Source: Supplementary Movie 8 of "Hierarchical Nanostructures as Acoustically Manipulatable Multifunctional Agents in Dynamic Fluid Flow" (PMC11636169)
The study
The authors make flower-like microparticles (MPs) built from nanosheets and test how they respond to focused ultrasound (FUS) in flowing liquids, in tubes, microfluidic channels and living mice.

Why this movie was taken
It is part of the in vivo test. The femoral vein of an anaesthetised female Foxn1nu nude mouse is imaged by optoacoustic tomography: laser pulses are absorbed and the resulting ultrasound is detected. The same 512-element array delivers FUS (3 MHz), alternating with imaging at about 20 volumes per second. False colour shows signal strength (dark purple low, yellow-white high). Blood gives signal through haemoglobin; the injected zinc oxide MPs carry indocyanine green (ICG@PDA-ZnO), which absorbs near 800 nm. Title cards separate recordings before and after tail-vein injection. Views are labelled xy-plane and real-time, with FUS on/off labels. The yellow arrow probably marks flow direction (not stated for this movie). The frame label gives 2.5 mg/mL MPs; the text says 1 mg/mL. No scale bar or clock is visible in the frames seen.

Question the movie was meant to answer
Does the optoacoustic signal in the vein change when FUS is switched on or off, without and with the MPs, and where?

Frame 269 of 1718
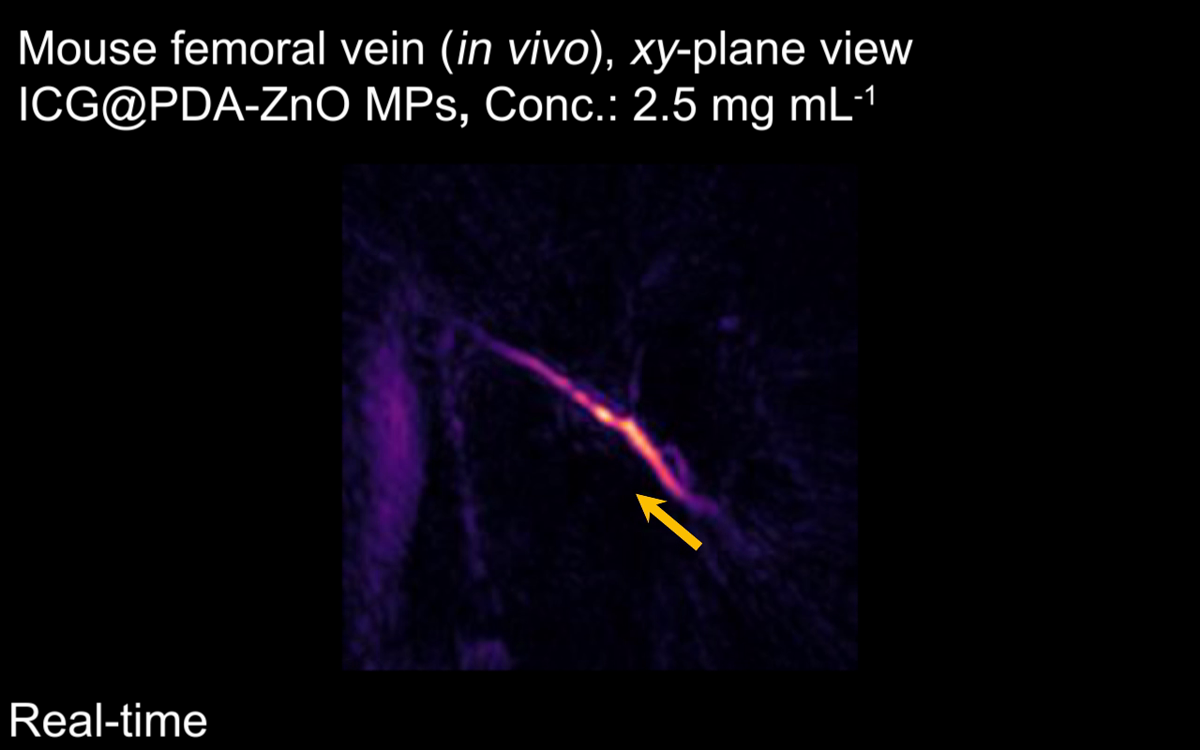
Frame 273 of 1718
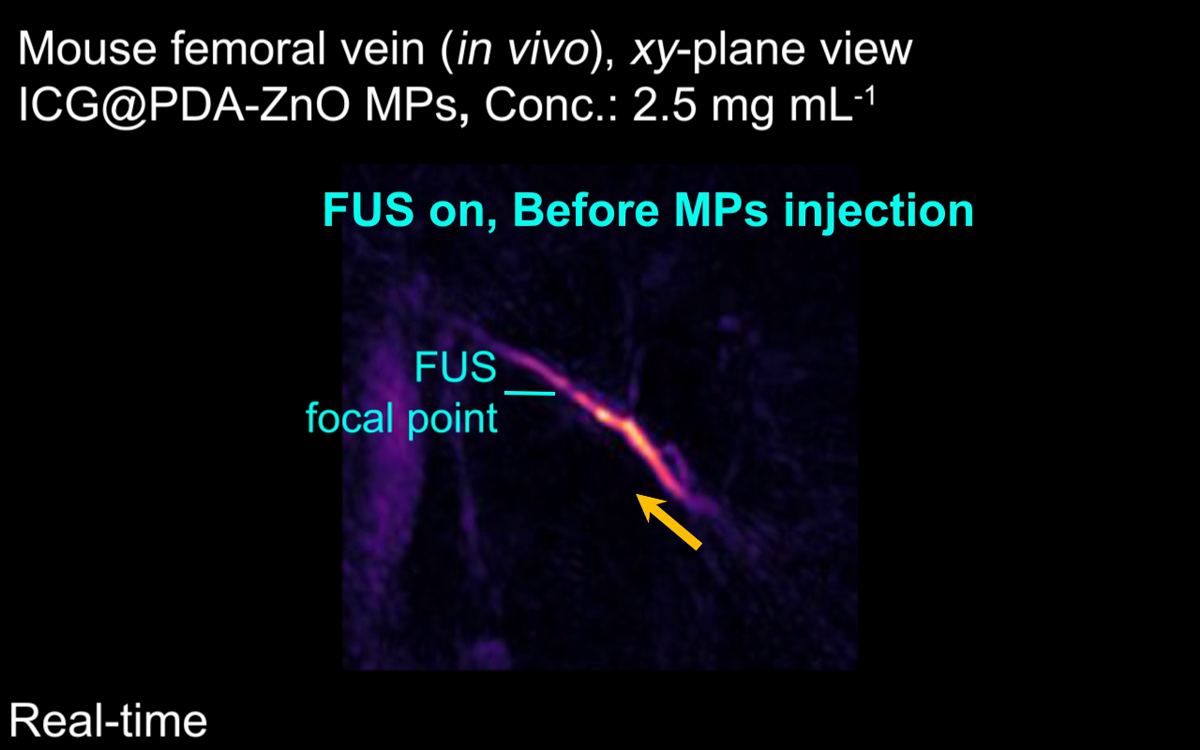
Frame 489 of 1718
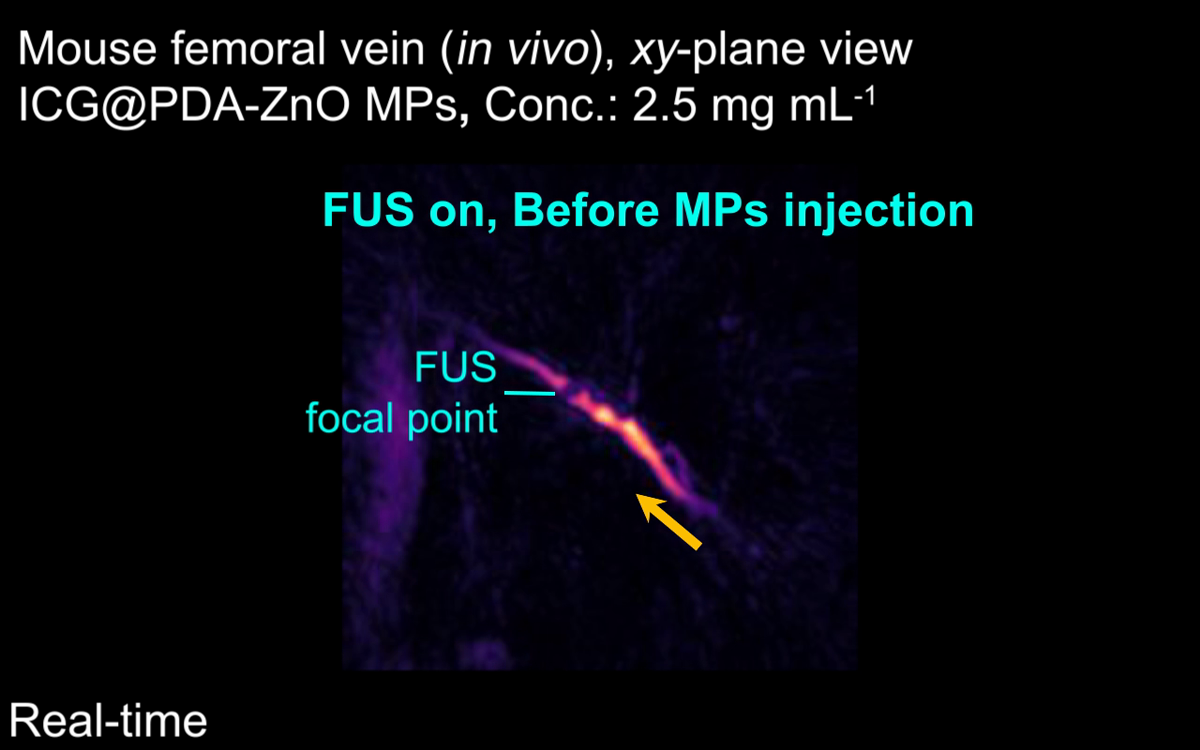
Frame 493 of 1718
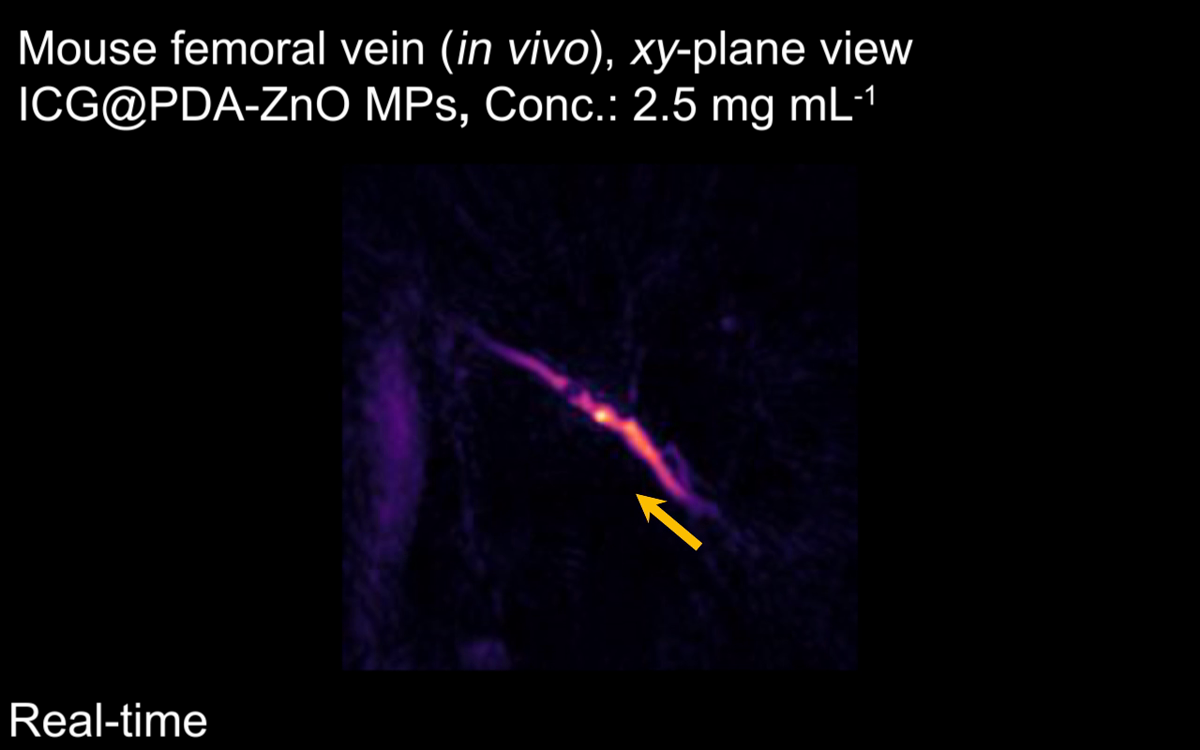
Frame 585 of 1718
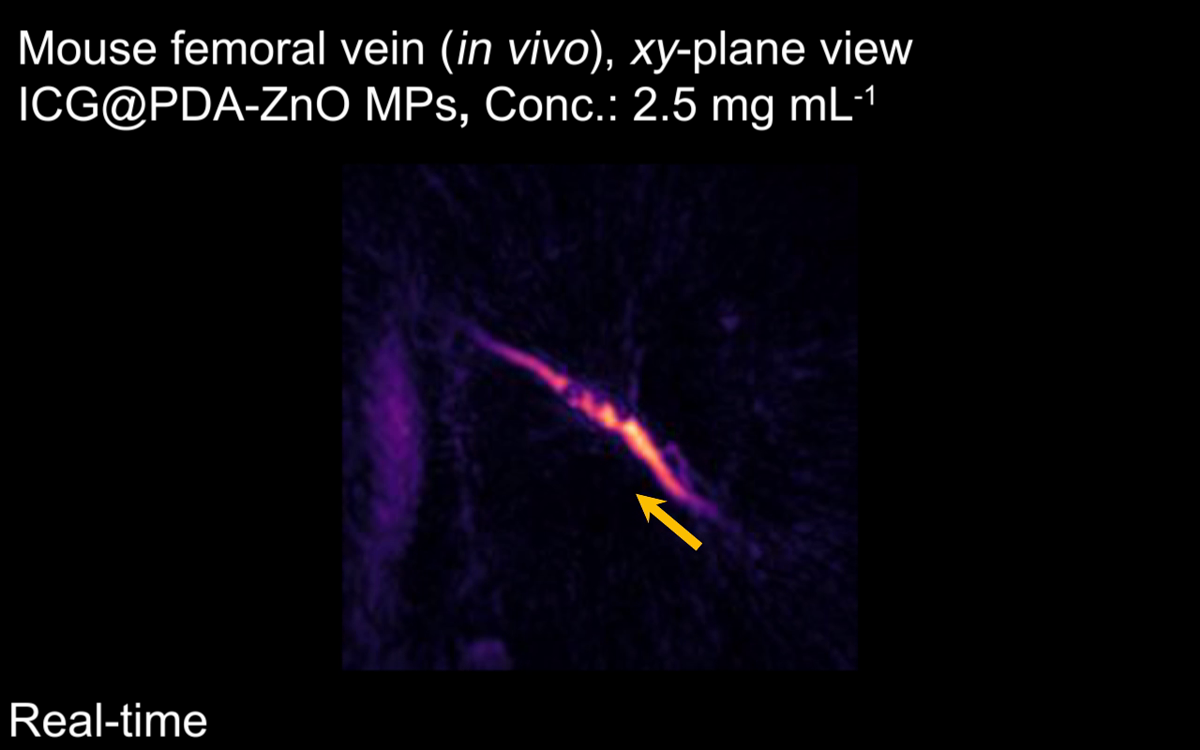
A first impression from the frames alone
Blood alone forms a stationary break and beads at the focus: possible acoustic gathering or stalling of red cells. Seen: the smooth blood column dims and beads at the focus from about 245-269, then opens into a short fixed break by about 295, all before the injection label. The control is therefore not empty. Established: in older chick-embryo work, megahertz standing waves reversibly stalled red cells in vessels and gathered them into bands half a wavelength apart. My earlier notes may therefore have dismissed red cells too quickly: force on one cell is weak, but crowded cells can act collectively. Inference: if bone or another interface reflects part of the 3 MHz beam, red cells could collect in beads and leave a cell-poor gap. A flattened wall, tissue motion or reconstruction error could look the same. If red cells are responsible, the later 'trapped' pattern may partly be a blood response.

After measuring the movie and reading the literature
Focused ultrasound opens a gap in blood
In one mouse vein, before particles were labelled as injected, one fixed gap opened in the blood signal at the ultrasound focus, which the authors already report as red cells being pushed away; whether cells moved or the vein narrowed was not tested.

What cannot be tested comes first: these files hold no wall image, Doppler, sham exposure or blood-only FUS-off period, so the cause of the gap is inference, and everything below rests on one labelled epoch in one animal.

Seen: in 1 of 1 pre-injection FUS epoch, the blood signal at the marked focus falls from 1.08 to 0.44 of its neighbours, about 18 times the frame-to-frame scatter. The gap is single and nearly fixed; distant vein and background do not change. So the particle-free control is not empty, as the first reader said.

The timing does not match the labels well. The fall begins near frame 245-250, before the label; the gap persists at 0.51 after the label disappears at 493; and the only labelled FUS-off comes after particles, with recovery to 0.82, not 1.08. FUS may have been on outside the labels, but that is unknown. In Movie S9 a break of 0.39-0.45 is visible before its injection and FUS labels. These count against attributing every break to ultrasound.

The beads are mostly not new. Most bright and dark patches precede the drop; the exposure adds one trough and sharpens its shoulders. Spacings are unequal and, if the field is about 10 mm, about 0.5 mm rather than 0.25 mm. Half-wave banding is not supported, though without a scale bar it is not firmly excluded.

Best reading, about 48%: acoustic forces displace red cells. The paper says so for this very movie, prints the gap in Fig 5c, shows a brain-vessel pair in Fig S27b and describes displaced porcine blood in Fig S7b, where I could not clearly see it. The nearest other paper opened reports, in mouse veins at 3 MHz, red cells pushed from pressure antinodes within 1-2 s; here the gap takes about 1.2 s at an inferred 60 fps. Narrowing of the vein is the main rival: downstream signal rises 13% instead of falling, and the vein widens meanwhile. Stalling cannot be judged because flow was not measured. Movie S7, with dyed particles, shows bright foci, a weak point against an automatic dark hole.

One untested leftover: the later ring labelled 'trapped MPs' may include a persisting blood gap, since the ratio falls again before the FUS-off label. Its two-trough shape differs from the earlier gap, so I give this 0.12.

Verdict: a real gap in the images, already published by the authors with the same explanation; beads mostly pre-existing; low interest.

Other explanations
1. Local narrowing of the vein (indentation or constriction): about 26%. For: local, slow onset, needs no downstream depletion. Against: the paper reports displacement in a tube. Test needed: B-mode of the wall; cannot be run.
2. Reconstruction or acoustic artefact (bubbles, shadow, residual ringing), or an anatomical weak spot: about 10%. For: S9 break before its FUS label. Against: background flat; S7 foci bright, but its dye is on particles that are themselves trapped, so this is weak.
3. Tissue or stage motion: about 7%. For: 2.4 px drift and whole-frame dips. Against: neighbouring peaks keep their positions.
4. Red cells gathered into half-wavelength bands by a reflection: about 6%. For: reflected standing waves in vivo are discussed in a check. Against: most beads precede the drop; spacing unequal and about twice 0.25 mm under the assumed scale. Test needed: changed frequency and a scale; cannot be run.
Other: about 3%. Stalled flow cannot be judged: no flow was measured.

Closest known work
PMC11636169 (source, opened): same observation and same main explanation. Left over: only kinetics, depth and the pre-existing beads.
PMC4793240 (opened in passages), nearest other paper: mouse vessels in vivo at 3 MHz, red cells pushed out of pressure antinodes with cell-free plasma beside them, onset 1-2 s, flow redirected or stopped. Differs: standing-wave resonators, about 50 um vein, optical imaging, lateral focusing rather than a transverse break.
PMC10514062 (opened in passages): microbubbles trapped in mouse brain vessels; not red cells alone.
PMC12955934 (opened in passages): FUS with optoacoustic guidance; no red-cell displacement in the passages returned.
PMC13120256 (abstract only): erythrocytes moving to standing-wave nodes.
The chick-embryo work named by the first reader was not found; it remains a recalled lead. The source's references 44 and 45 could not be identified: no reference list in the file.

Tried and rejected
Inferno and plasma colour maps (worse on bright vein pixels than magma). Uniform dimming or rescaling as the cause (flanks hold or rise). Regular beading caused by FUS (peaks largely pre-exist). Half-wave spacing (unequal; too large under the assumed scale). S7 as a uniform-dye control: its dye is on trapped particles. S9 as a repeat: its break precedes the FUS label and counts against. The lateral-vessel trace as a control: it overlaps label text. A first S7 plot missed the tube and was redone.

